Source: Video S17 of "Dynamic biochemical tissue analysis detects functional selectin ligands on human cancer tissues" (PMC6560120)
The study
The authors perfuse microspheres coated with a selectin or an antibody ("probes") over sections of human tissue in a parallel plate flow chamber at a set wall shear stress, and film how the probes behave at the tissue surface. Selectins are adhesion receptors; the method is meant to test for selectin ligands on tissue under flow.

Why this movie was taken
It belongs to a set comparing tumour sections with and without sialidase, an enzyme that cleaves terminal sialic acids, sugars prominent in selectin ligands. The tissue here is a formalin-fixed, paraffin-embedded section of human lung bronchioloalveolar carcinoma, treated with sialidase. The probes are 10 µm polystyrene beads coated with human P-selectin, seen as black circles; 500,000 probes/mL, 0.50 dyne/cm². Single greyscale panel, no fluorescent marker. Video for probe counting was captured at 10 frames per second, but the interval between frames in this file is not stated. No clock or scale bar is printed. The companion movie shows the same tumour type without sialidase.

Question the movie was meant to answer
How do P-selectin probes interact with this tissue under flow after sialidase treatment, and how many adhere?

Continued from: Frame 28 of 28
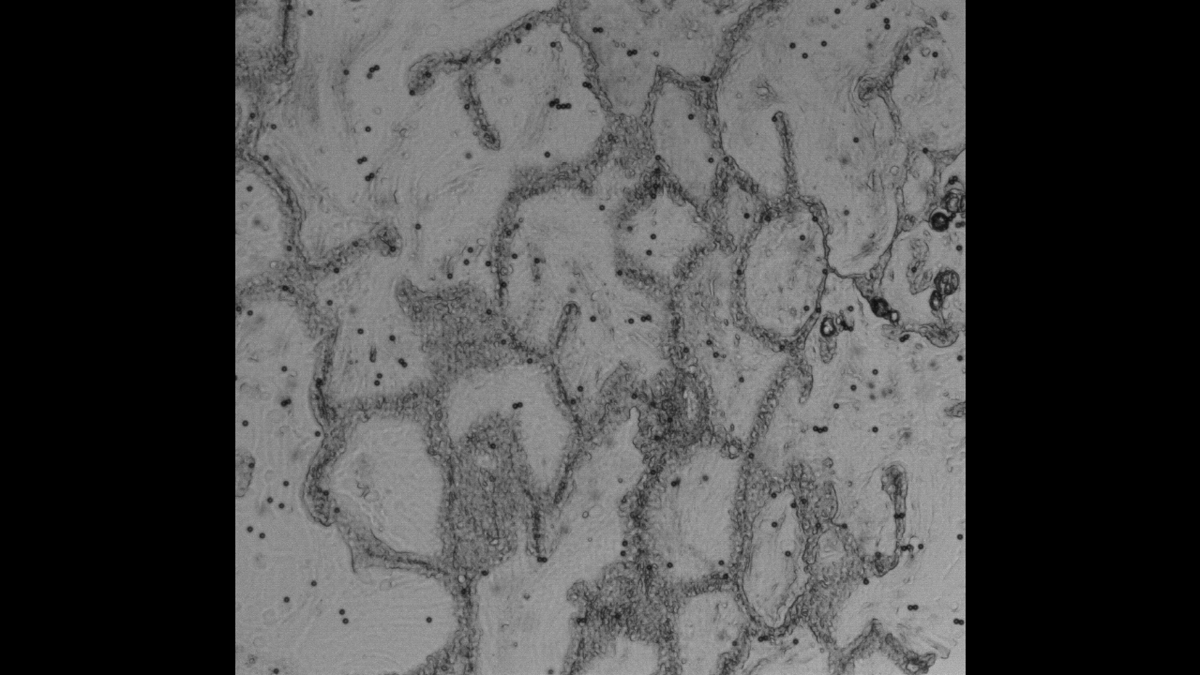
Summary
P-selectin on the beads can hold only where the fixed tumour section offers a ligand strong enough to resist shear. Sialidase should remove ligands that depend on terminal sialic acid and might spare sulfate-dependent ones. Many probes were already attached at frame 1, and nearly all of these, including the triplet and the doublet beside the dense mass, kept their places through frame 28 without creeping. Shear carried the others right to left, many near the surface at about 2 to 2.5 bead diameters per frame and others at up to twelve, at a similar pace over cells and open airspaces. An aggregate crossed successive septa without arrest (frames 19–26). New arrests were rare but real: a doublet pivoted to rest beyond the far-left septum (frames 6–8), a probe lodged against a fixed one at the foot of a free-ended septum (from frame 13), and one stopped on a luminal clump (frames 22–24). A fourth slowed to near rest on septal cells at the end (frames 26–28), too late to confirm. One probe moved at half the usual pace for several frames (5–11), the closest thing to rolling. Focus softened around frames 13–18, when weak tethers on cells could be missed. The frame interval is not stated; at 10 per second the movie would last about 3 s.

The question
After sialidase, moving P-selectin probes mostly passed over the tumour without sustained rolling, and only three of more than a hundred followed passages ended in a lasting arrest. Roughly 100 probes stayed fixed throughout. They lie both on septa and over airspaces, so the total cannot be read as specific binding to tumour cells. The untreated companion shows a closely matching section of the same tumour. By the same criteria it has about three times as many probes in sharp view (about 415 against 135) and about twice as many fixed ones. Some 150 more creep steadily at up to about 0.3 diameters per frame, as rolling would look; here almost none creep. Sialidase therefore goes with loss of rolling and of much adhesion, as expected if most ligands need terminal sialic acid. This is one section each, the frame intervals may differ, and a control-bead baseline on this tissue is missing, so the fixed remainder could be largely nonspecific.

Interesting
First, probes stay fixed over airspaces, and all three lasting arrests happened there. Retained mucin or proteoglycan could carry ligand, or the slide could be sticky. Persistence is certain, the cause is not. EDTA, which disables calcium-dependent selectin binding, a blocking P-selectin antibody and uncoated beads would test this, alongside mucin and heparan sulfate staining.

Second, several fixed pairs and triplets lie roughly along the flow. The movie shows two ways to make one: a moving doublet anchored by one bead and swung round by the shear (frames 6–8), and a single lodging behind a fixed probe (frame 13), which resembles the secondary tethering known for leukocytes. Most probes that touched fixed ones still moved on. Filming the start of perfusion, at several bead concentrations, would show which route dominates.

Third, two probes took the same path and behaved differently, once when only the follower slowed (frames 5–9) and once when only the follower was caught (frames 22–24). Bead-to-bead differences in selectin coating or height could explain this, as could rare sialidase-resistant patches, perhaps sulfated glycans, met by chance. Confidence is low. Bead-coating measurements, heparinase or chondroitinase, and repeated perfusion over mapped sites could separate them.

